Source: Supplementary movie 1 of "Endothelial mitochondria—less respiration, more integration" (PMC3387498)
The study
The authors review what mitochondria do in the cells that line blood vessels, in health and disease, and add a few of their own images and movies of mitochondria in cultured endothelial cells.

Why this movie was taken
It accompanies the basic description of mitochondria within one living cell; no drug or other treatment is mentioned. The cell is not named for this movie; it is probably the human umbilical vein endothelial line EA.hy926, used for another figure and thanked for in the paper. Green is taken to be fluorescently labelled mitochondria; the label and microscope are not stated. There is a single panel showing a small field. The printed clock runs from 00:00 to 13:09, with no unit given, most likely minutes:seconds. The file has 600 frames. Scale bar 2 µm.

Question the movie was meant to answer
How do individual mitochondria within one cell behave over time, in position and in shape, and how do they compare with one another?

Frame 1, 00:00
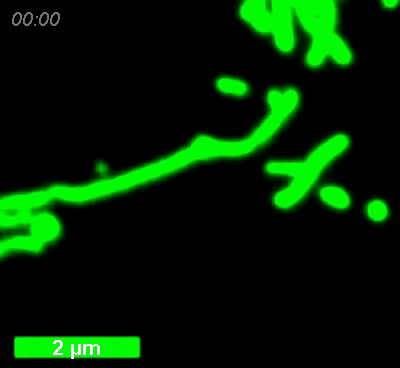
In a living endothelial cell, probably EA.hy926, mitochondria form a population whose shape is set by opposing processes. From other work, mitofusins and OPA1 fuse the outer and inner membranes, Drp1 constricts and divides them, and kinesin and dynein carry them along microtubules, with actin and ER contacts anchoring or shaping them. Endothelial cells make much of their ATP by glycolysis, so their mitochondria are thought to matter largely for calcium handling, reactive oxygen species and survival signalling. With no treatment mentioned, the movie asks how individual organelles move and remodel at rest.

At the start, the population is mixed. One tubule runs at least 5 µm, continuing out of the field, with a forked tip and a small bulge along its shaft that could be a branch bud or an overlapping neighbour. Beside it lie a three-armed mitochondrion, short rods about half a micrometre long and a nearly spherical one, while others crowd together at the field's edge, perhaps toward denser cytoplasm. This variety fits a balance between fusion and fission, but one frame cannot show either. The label looks saturated, so touching mitochondria may not share a matrix, and brightness says nothing reliable about membrane potential.

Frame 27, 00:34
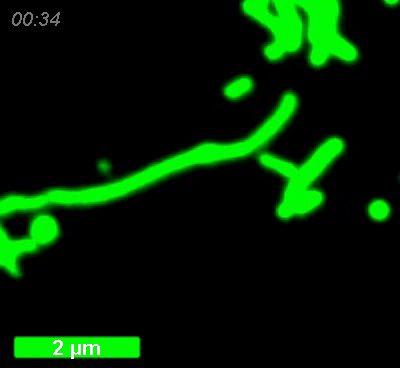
Over these 34 s the resting cell mostly jostles and reshapes its mitochondria in place, and the main change is a new contact. The short rod beside the three-armed mitochondrion shifts about 0.4 µm, touches its lower arm by about 00:22, and then overlaps it. That averages roughly 0.01 µm/s, far below typical motor-driven runs in other cells, so drift, brief tugs or shared cytoskeletal motion could explain it. Contact can precede mitofusin-dependent fusion, but the saturated label cannot show matrix mixing. The thin arm also swings to within a gap's width of the long tubule.

The long tubule loses its forked tip within 5 s, through branch retraction or a neighbour slipping out of focus. Its bulge swells on both sides, then flattens without growing a branch, which weakens the bud idea. A second short rod pivots with little net travel, while the sphere barely moves. Near the round mitochondrion, neighbours rearrange abruptly after 00:28, suggesting local forces rather than a cell-wide shift.

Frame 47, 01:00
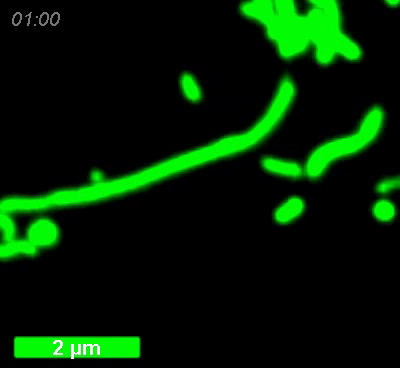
The resting cell now shifts from jostling to directed pulls, and the three-armed mitochondrion comes apart. Between 00:52 and 00:55 its thick shaft slides about 0.6 µm roughly along its own axis (about 0.23 µm/s), then pauses until 01:00, compatible with a short motor-driven run. As the shaft moves, the thin arm's contact shifts from its middle to its rear end; the two touch there until 00:59 and part by 01:00. A joint that slides along the shaft suggests two mitochondria crossing or docked, not one branch severed. The short rod leaves at about its original size, so its contact was probably overlap or brief docking too.

The long tubule kinks and extends a side spur by 00:47, which shortens by 00:51 and is gone by 00:52, probably a failed tug on its membrane. Its end later advances and tapers, also suggesting pulling. A tiny faint body beside the shaft stands clear of it at 00:44 and touches it by 00:52, so it is probably a separate small mitochondrion. The other short rod travels about 0.8 µm while turning, whereas both round mitochondria barely move: mobility differs between neighbours.

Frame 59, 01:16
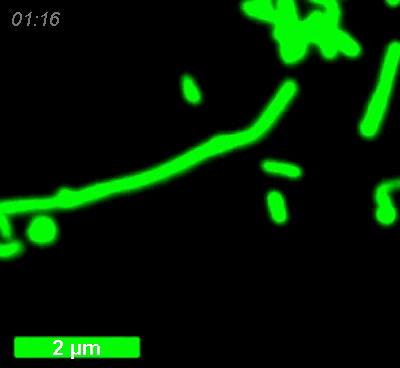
The resting cell keeps pulling some mitochondria while neighbours stay put. The thick shaft freed earlier runs on, its rear end covering about 0.9 µm in roughly 5 s (about 0.17 µm/s), straightening as it goes. It has stopped by 01:08, a run-and-pause pattern that fits motor transport. The thin arm it left behind hardly moves, and the nearby short rod swings upright with little net travel.

The long tubule's tip draws back while its shaft bulges, then advances about 0.4 µm between 01:08 and 01:11 as the bulge vanishes. It touches the crowded mitochondria at 01:13 and withdraws by 01:16, so this is a brief contact without lasting fusion. The bulge is therefore probably slack or redistributed membrane, not a bud. The tiny body that docked on the shaft by 00:52 now slides about 0.55 µm along it, away from the tip, and flattens into a low bump from about 01:05. Since it was clearly separate earlier, this is a small mitochondrion either fusing or riding pressed against the shaft; the saturated label cannot tell which.

By 01:11 a thin mitochondrion at the field's edge curls onto the smaller sphere and stays there, either docked, fused or overlapping.

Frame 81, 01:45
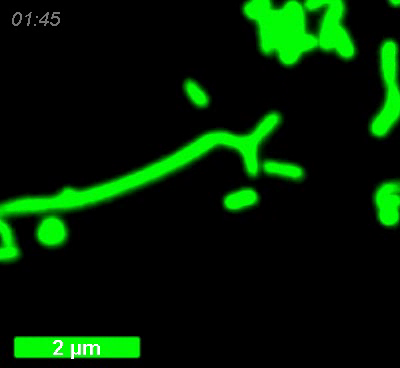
The resting cell gives its long mitochondrion a new branch, probably by pulling one out of its side. After reaching back toward the crowded mitochondria at 01:21 and withdrawing by 01:25, the tubule holds fairly steady until 01:42. A stub shows at 01:44, and by 01:45 its end has become a Y, with a new arm about 0.55 µm long stopping just short of the thin mitochondrion. As the arm forms, the tip beyond it draws back about 0.25 µm and the shaft bows toward it, so membrane seems to be taken from the tubule itself. That and the smoothly tapered junction favour a local tug over a chance overlap or a neighbour fusing on from out of focus. In other mammalian cells KIF5B rapidly extends such thin tubules from mitochondria along microtubules, and they also retract [PMC7478960]; the roughly 0.2 µm/s seen here would fit a motor.

The short rod rounds up by 01:30, perhaps tilting, then jumps about 0.6 µm by 01:36 and lengthens again. The thick shaft bends and narrows midway but does not divide. The thin mitochondrion stays on the smaller sphere and curls tighter, so that contact is more than a passing touch.

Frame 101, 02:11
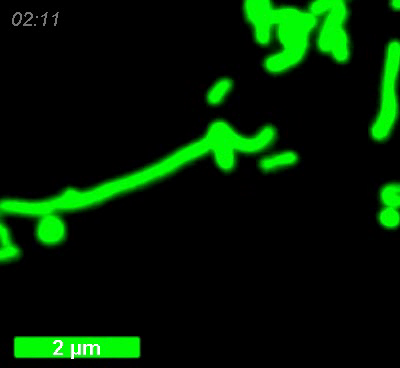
The resting cell fails to keep the long mitochondrion's new branch. The arm first stretches and thins to about 0.7 µm, its tip touching the lower short rod from 01:48 to 01:50, then it collapses and is gone by 01:53 while the other arm has lengthened by about 0.35 µm. No fragment remains and the rod does not enlarge, so retraction is likelier than fission or fusion. The recoil, about 0.27 µm/s, is at least as fast as the extension; probably the pulling force let go and membrane tension drew the arm back into the shaft.

The lower rod then turns upright by 01:58 and moves about 0.5 µm onto the tubule between 02:02 and 02:07, fast enough for motor transport. At 02:11 it projects from the shaft like a side branch, so a "branch" can also come from an arriving neighbour, either fused or simply crossing. The upper rod touches the same site at 02:02, pivots there and detaches by 02:11: a contact without lasting fusion.

The smaller sphere now separates almost completely from its curled partner, favouring docking or overlap over fusion. The thick shaft loses its waist without dividing.

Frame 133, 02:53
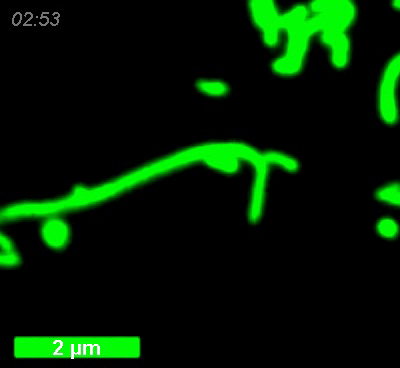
The long mitochondrion pays out its end in a new direction and probably makes a fresh contact. Its tip runs beside the thin mitochondrion until 02:39, touches it by 02:41 and bends down by 02:47 as a short stub. The stub waits until 02:51, then shoots out about 0.75 µm by 02:53, roughly 0.3 µm/s, fitting an abrupt motor pull. The arm thins while the hump behind it flattens, as if slack were drawn into it. At 02:39 a small gap inside that hump shows membrane strands lying side by side, folded or overlapping. The thin mitochondrion now joins the elbow, giving a Y again, this time by a neighbour's arrival; fusion and docking look alike here.

The rod that arrived at 02:07 stays on: it projects about 0.5 µm at 02:18, then folds beneath the shaft. This outlasts earlier touches, favouring fusion or a tether. The upper rod instead turns through about 115° almost in place, perhaps held at one point. The smaller sphere separates fully from its partner, further supporting docking or overlap there.

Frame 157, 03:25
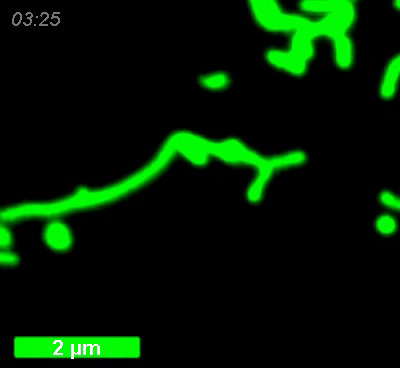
The long mitochondrion holds its forked shape while probably being tugged at several points at once. Its downward arm first stretches to about 1.3 µm by 02:56, with a narrow waist setting off a faint bead at its tip, then snaps back to about 0.95 µm within about 1.5 s, at roughly 0.3 µm/s. No fragment is left behind, so the pull probably let go before the tip could be cut off. The arm then bends toward the folded rod and shortens to about 0.75 µm by 03:09, lunges again from 03:12 to about 1.2 µm by 03:18, and withdraws to about 0.6 µm by 03:25. Repeated reach and recoil fits intermittent motor pulling against membrane tension, though tilting out of focus could account for part of it.

The thin mitochondrion that made the second arm swings at the junction but never detaches, so this contact already outlasts most earlier touches and favours fusion or a firm tether over crossing.

The folded rod also stays on. Between 03:20 and 03:25 it moves about 0.5 µm back along the tubule, and the shaft kinks sharply at its attachment. Their shared displacement at about 0.1 µm/s suggests a mechanical link, with the single hump now becoming two swellings; whether rod or shaft is pulled is unclear. Nearby, the upper rod only rocks and the larger sphere barely moves, so the force is local.

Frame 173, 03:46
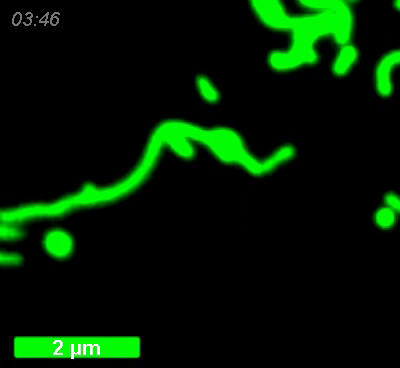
The long mitochondrion loses its downward arm again while keeping its neighbour. The arm shortens to about 0.4 µm by 03:30, lunges and thins to about 0.9 µm by 03:33, then falls back to about 0.5 µm by 03:37. It disappears between 03:41 and 03:43, at roughly 0.2 µm/s. No fragment is left, and the swelling behind it enlarges as it goes, so membrane was probably drawn back into the shaft. A gap in that swelling from 03:38 to 03:41 again suggests folded strands. The thin mitochondrion narrows at the joint at 03:42 but stays on, turning the Y into an elbow; this strengthens the case for fusion or a firm tether. The folded rod also stays attached as the kink beside it sharpens.

In the crowd, a downward arm tilts and kinks by 03:35. By 03:42 a sharp, dim neck sets off a rod about 0.5 µm long, which still touches the mass at 03:46. No fully dark gap opens, so this may be a constriction, an early step of fission, or two docked mitochondria swinging apart.

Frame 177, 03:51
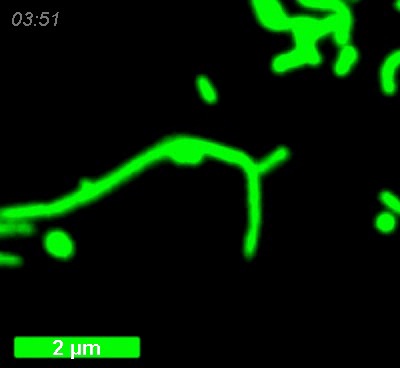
The long mitochondrion abruptly shoots its downward arm back out, probably pulled by a motor and fed by membrane stored in the swelling behind it. No arm is visible at 03:47, but it reaches about 0.6 µm by 03:49 and 1.4 µm by 03:51, roughly 0.35 µm/s; this matches or slightly exceeds the burst at 02:51–02:53 (about 0.3 µm/s) but carries on farther. The swelling, which again shows a gap at 03:47, shrinks as the arm emerges and is gone by 03:50. This supports the view that the lost arm had been folded back rather than cut off.

Only afterwards does the sharp kink farther back relax and the shaft straighten, as if slack were used first and tension then spread along the tubule. The folded rod moves with the shaft, again favouring a link. The thin mitochondrion stays at the corner while membrane apparently passes it, so the joint may be a sliding branch point or an outside anchor. The upper rod barely moves, so the pull is local.

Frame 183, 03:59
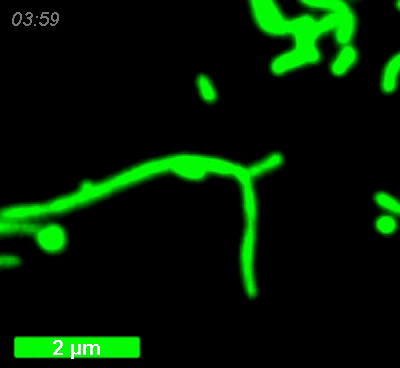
The long mitochondrion keeps feeding its downward arm, more slowly and now apparently by using slack farther back. The arm grows from about 1.4 to 2.0 µm, averaging roughly 0.08 µm/s, against about 0.35 µm/s in the earlier burst. The advance fades until 03:58, then picks up as the tip veers onto a new heading, perhaps along a curved or different microtubule. Meanwhile the arched shaft sinks about 0.3 µm and flattens, consistent with tension pulling it straight. Rising resistance or a weaker motor pull could explain the slowing.

The arm thins and narrows midway from 03:55 but stays continuous, so this looks like stretching, not division. The folded rod sinks with the shaft, and the thin mitochondrion stays at the corner, supporting firm links at both.

The larger sphere rounds up and shifts about 0.15 µm to touch a faint thin mitochondrion by 03:59; fusion, docking and overlap look alike here.

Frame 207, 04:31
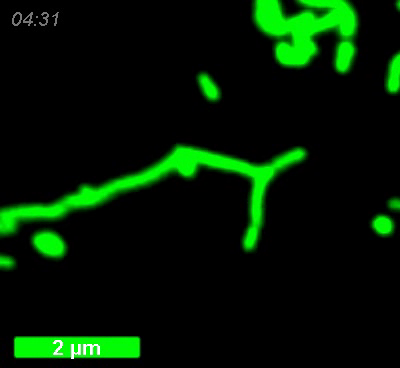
The long mitochondrion loses its grip at the end of the stretched arm, which recoils. The arm first creeps from about 1.9 to 2.1 µm by 04:10 while two narrow waists turn it into a string of beads. It then drops by about 0.4 µm between 04:10 and 04:11 (roughly 0.3 µm/s) and more slowly to about 1.4 µm by 04:15, ending near 1.2 µm. This fast start with a decaying tail is what a stretched tube does when a motor lets go. One waist disappears and the other softens as the arm shortens and thickens, which favours tension-driven pearling over Drp1 constriction. No fragment is visible, so recoil is likelier than fission, although a pinched-off bead leaving focus would look similar; in other cells such pulled tails can be severed with Drp1's help [PMC10998583].

The thin mitochondrion's far end moves outward about 0.3 µm and the corner follows, which weakens the fixed-anchor idea but still supports a link. The folded rod swings crosswise by 04:04, projecting on both sides of the shaft; this favours a tethered crossing over end-to-side fusion. The shaft later kinks there, probably as slack returns.

The larger sphere separates from its faint neighbour and becomes oval, so that contact was brief docking or overlap.

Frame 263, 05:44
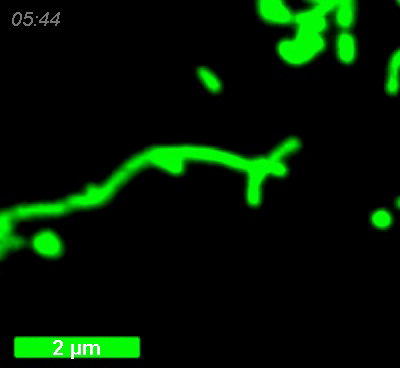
The long mitochondrion reels in its downward arm, now slowly and smoothly. The arm shortens from about 1.25 to 0.6 µm over 73 s (roughly 0.01 µm/s), losing its waists and becoming a blunt stub. No piece breaks off, so elastic or viscous relaxation after motor release is likelier than fission. The shaft meanwhile arches into a rounder curve, probably absorbing returned length.

By 04:39 a second blunt end pokes out beyond the corner, reaching about 0.4 µm and persisting. The thin mitochondrion's joint turns narrow and dim at 04:50–04:56, then meets this stub from the side. This weakens the earlier case for fusion there and favours tethering or crossing, though a fused branch point that has remodelled is possible. The folded rod stays with the arching shaft, still linked.

In the crowd, the rod that necked at 03:42 looks continuous with its partner again at 04:45 and 04:56, then narrows sharply once more by 05:06. A neck that comes and goes does not show division here; repeated docking or a reversible constriction both fit.

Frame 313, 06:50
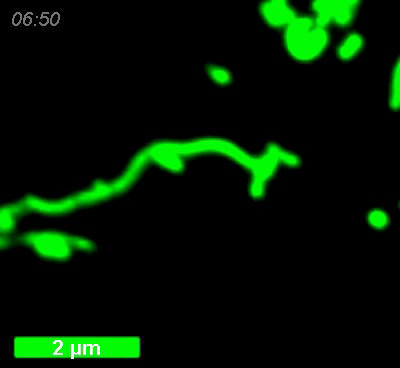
The thin mitochondrion at the end of the long one comes free for a moment and then re-docks, showing that their joint is loose. The joint narrows and dims by 06:07, and at 06:32 the signal between them falls nearly to background, leaving the two almost end to end. Contact returns at about 06:40, and by 06:48 the thin one has slid back about 0.2 µm onto the corner. Parting and rejoining within seconds favours tethering or docking over stable fusion, although fission followed by a new contact would look the same. The corner's blunt stub, meanwhile, folds upward between 05:55 and 06:07, a small slit at 06:04 marking the fold. The shaft bows into a rounder arch at the same time, so membrane probably shifts along the tubule rather than being lost.

The faint neighbour meets the larger sphere by 05:55, and from about 06:27 a thin process emerges on the far side, reaching about 0.4 µm by 06:50. It probably slides across the sphere, although tubule growth from the sphere is possible.

In the crowd, one mass rounds up with a notch, perhaps a curled mitochondrion, and the rod that repeatedly necked swings clear of its partner.

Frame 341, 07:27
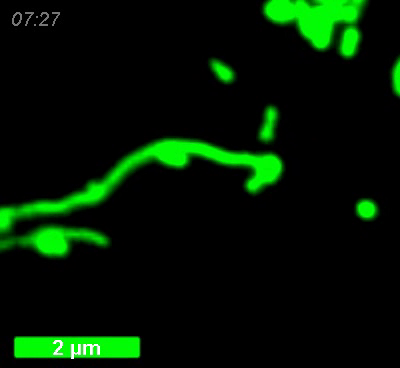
The thin mitochondrion finally comes free of the long one. A narrow gap opens at the joint by 06:57, and after a brief near-touch the gap is clear at 07:09. The thin one turns through roughly 80–90° by 07:20, and its other end, formerly the outer one, apparently rests on the same corner from 07:15 to 07:20 before parting by about 0.2 µm. Re-contact by the opposite end argues for loose docking, and against the earlier suggestion of lasting fusion; transient fusion ended by fission remains possible for the original four-minute contact. Separate cytoskeletal tugs on its two ends could explain the pivot.

Once freed, the long mitochondrion's corner curls up. A small hole shows at 07:20 and closes into a round bulb by 07:27, probably a folded loop tightening beyond resolution, while the shaft's arch flattens. The stub persists.

The faint neighbour extends to about 0.75 µm beyond the larger sphere by 07:15, then shortens slightly. It now arches over the sphere's edge, favouring sliding past over growth from it.

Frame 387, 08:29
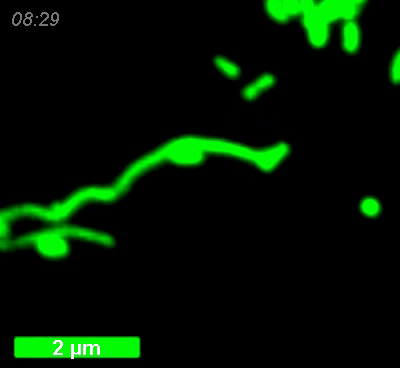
The long mitochondrion keeps its curled end for about 50 s, then opens it abruptly. The bulb and inward stub persist until 08:18, with a faint dark spot inside the bulb at about 07:38 supporting the folded-loop idea. Within about 3 s, by 08:21, the stub is gone and an arm about 0.4 µm long points outward, so the loop was probably pulled open, although stub retraction plus a new arm would look similar. In the same few seconds, between 08:18 and 08:22, the freed thin mitochondrion, which had mainly pivoted back and forth, moves about 0.6 µm toward the upper rod, at roughly 0.15 µm/s. Two motor-speed jumps so close in time and place suggest a shared cytoskeletal pull, but coincidence is possible.

Farther back, a knobbed kink travels about 0.65 µm away from the tip by 07:57 (roughly 0.02 µm/s) and stalls. Its knob can be followed back to the tiny body that docked on the shaft early on, so that attachment has lasted more than seven minutes. A second bend then grows, probably slack buckling between anchored points. The folded rod shifts with the arch, still linked.

The faint neighbour now forms a continuous curve over the larger sphere's edge, further favouring crossing over growth from it.

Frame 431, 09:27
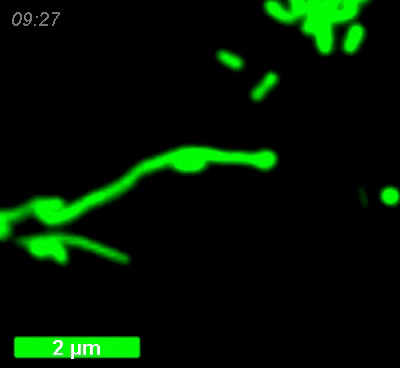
The long mitochondrion gathers its slack into a fold near its far end instead of shortening much. The second bend is sharpest at about 08:32 and straightens by about 08:53, as a faint spur rises from the older knob at 08:38. The knob then rounds up by 09:18, and at 09:27 it resolves into a hook about 0.5 µm long, with strands probably lying side by side. Sliding between attachment points fits, though a crossing neighbour could look similar. At the tip, the outward arm has collapsed by about 08:34 and a short downward spike at 08:58 is gone by 09:02, probably brief failed tugs.

The folded rod shows a slit against the shaft from 08:49 to 09:07 while one end stays joined. It is therefore held at one end, not fused along its length.

The freed thin mitochondrion rocks through about 80–90° and back with little net travel, so rotation and transport are separable. The faint neighbour advances about 0.35 µm past the larger sphere as its rear end draws in from the field's edge, strengthening the case for sliding over growth. The sphere meanwhile develops a short, blunt lobe.

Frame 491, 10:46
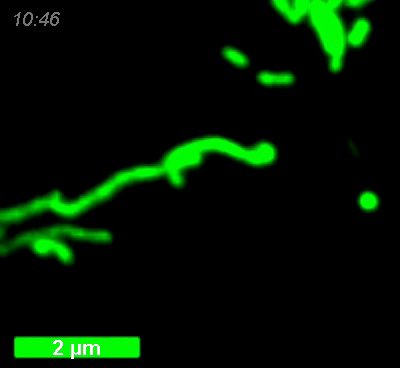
The long mitochondrion shifts its slack toward its tip, probably by sliding between points of attachment. The far hook has opened to a short spur by 09:53, just as a sharp bend appears about 1 µm nearer the tip. By 10:25 that bend has straightened, while the tipward arch has become rounder. This makes a crossing neighbour at the hook less likely. A hole in the end bulb from 09:43 to 09:53 again suggests a folded loop.

The folded rod hangs by one end at 09:43 and still shows a slit at 10:04. A spur about 0.3 µm long then emerges at its joined end by 10:20 and persists: either the rod's other end sliding through, or a newly pulled branch.

The freed thin mitochondrion pivots, closely approaches or touches the upper rod from about 10:08, then parts by 10:45. The faint neighbour backs up about 0.3 µm, as expected if it slides. The larger sphere now appears as a bent rod, so its roundness was only temporary. The isolated round mitochondrion drifts out to the field's edge and comes back about 0.4 µm between 09:58 and 10:46, most of it in the first 25 s at about 0.015 µm/s. It is a slow wanderer with no sign of a directed run, so confined drift or weak cytoskeletal pulls would suffice.

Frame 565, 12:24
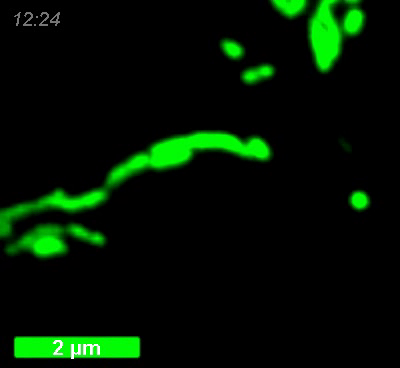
The resting cell's mitochondria now develop narrow necks, but none is clearly cut. The faint thin mitochondrion turns beaded by 11:51, and by 12:24 a dim neck sets off an end piece about 0.7 µm long. The neck still carries about two-fifths of the signal of the arch beside it, so division is possible, but a constriction, or a stretch tilting out of focus, fits as well.

The long mitochondrion also pinches. A neck mid-shaft appears by 11:19 and by 12:24 has fallen to under a third of the saturated signal beside it, without a clear gap. Drp1 acting at ER contacts, tension-driven pearling or light stress could each cause this; in other cells beading of the matrix can be repetitive and reversible [PMC5472732], and in dye-loaded fibroblasts it can be a light-induced artefact [PMC11853634]. The label has also dimmed steadily, so necks hidden earlier by saturation now show. The freed thin mitochondrion keeps a waist but stays whole.

The end bulb unfolds abruptly between 11:23 and 11:24, its tip advancing about 0.3 µm in roughly 1.3 s and leaving a beaded segment about 0.7 µm long by 11:35; this supports the folded loop. It bunches up again by 12:18. The folded rod's spur follows, vanishing between 11:26 and 11:31 as the rod lies flush with the shaft, as if the pull had travelled back along the tubule and drawn the rod's own end in.

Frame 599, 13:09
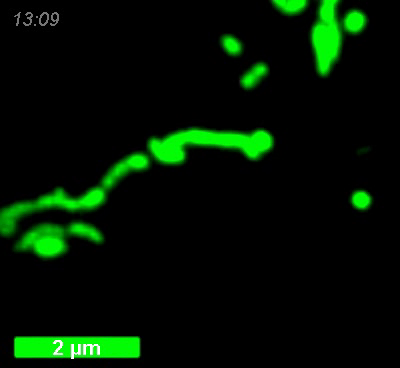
The resting cell may now be dividing its long mitochondrion, which would leave a far piece about 2 µm long. Beside the folded rod a neck narrows through 12:46 and then opens between 12:53 and 12:57; its signal drops to about a fifth of that on either side and stays low to 13:09. The facing end rounds off, fitting membrane relaxing after scission, probably Drp1-driven. There is little recoil, so tension was low or both pieces were held. Several things hold this back. The folded rod swings away crosswise just as the gap opens and may have hidden an older junction; the gap is near the resolution limit; and it is followed for only about 12 s. The mid-shaft neck, nearer the field's edge, is a warning: its signal falls almost as low at 12:51, then recovers to nearly half by 13:09, so a deep dip alone does not prove division.

The far piece still folds: its tip stands up by 12:46, then rounds into a lobed bulb. The faint mitochondrion's necked end stays joined by a dim bridge that does not fade further, so its division is not strengthened. The freed thin mitochondrion rocks and keeps its waist undivided, which also shows that necking alone does not predict division. The isolated round one barely moves, underlining how differently mitochondria behave within one cell.

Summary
In this untreated endothelial cell, mitochondria are flexible tubes whose positions and shapes are probably set by motor pulls, tethers and membrane tension. Fusion and fission would then join or cut them. Rates assume a minutes:seconds clock.

At first, mitochondria mostly jostled in place. From 00:52 to 01:07 one shaft ran in two bouts at about 0.17–0.23 µm/s with a pause between, consistent with motor transport. The longest mitochondrion repeatedly extended and lost side arms, at about 0.2–0.35 µm/s each way. Its downward arm reached 1.3 µm at 02:56 and snapped back, shot out again from 03:47, reached about 2.1 µm by 04:10, recoiled within seconds and then shortened slowly until 05:44. Its beaded waists eased as it recoiled, which suggests tension caused them. Swellings that shrank as arms emerged suggest folded slack.

A thin mitochondrion joined the tubule's end from about 02:41, parted briefly at 06:32, re-docked, parted again at 07:09, touched by its other end and then left, favouring loose docking. A tiny body that had been separate at 00:44 docked on the shaft by 00:52 and stayed as a bump to the end, the best fusion candidate. Late on, necks appeared. One opened in the long mitochondrion at about 12:55, the best fission candidate, while another dimmed almost as far and recovered.

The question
The movie answers this partly. It clearly shows that neighbours in one cell behave differently. The isolated round mitochondrion wandered slowly within about 0.6 µm. Small rods pivoted and sometimes travelled. The long tubule changed shape continually while its shaft stayed in the same region: compare 00:00, 02:11, 03:59, 07:27 and 13:09. Roundness could be temporary, as the larger sphere appeared as a bent rod by 10:46.

It does not establish fusion or fission. Saturated label, a single plane and no matrix-mixing test leave overlap, docking and focus changes possible. Nor does it identify motors or represent other cells.

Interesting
1. The long mitochondrion may store length in folds. Its swelling disappeared as the arm emerged at 03:47–03:51, and holes appeared in later bulbs, one of which unfolded in about a second at 11:24. This could let it reach out quickly without growing. KIF5B pulls out thin tubules in other cells [PMC7478960]. Confidence is moderate. Fast 3D super-resolution imaging with labelled microtubules, plus acute KIF5B or dynein inhibition, would test it.

2. Long contact need not mean fusion. The thin mitochondrion stayed for about four minutes, let go, re-docked and left, whereas the tiny body never left. Docking may therefore be regulated separately from fusion. Confidence is moderate, since transient fusion is possible. Photoactivated matrix GFP, with and without mitofusins, would show whether contents mix.

3. Necks cluster late, but so does dimming. The labelled signal falls by about half over the movie, which unmasks necks that saturation would have hidden. Still, the mid-shaft neck deepened while its neighbours stayed saturated, so some narrowing is real. Local Drp1 action, reversible constriction as in neurons [PMC5472732], or light stress as in fibroblasts [PMC11853634] could each explain it. Confidence is low. Drp1 and ER imaging, unsaturated exposure, Drp1 knockdown and lower light doses would separate these.

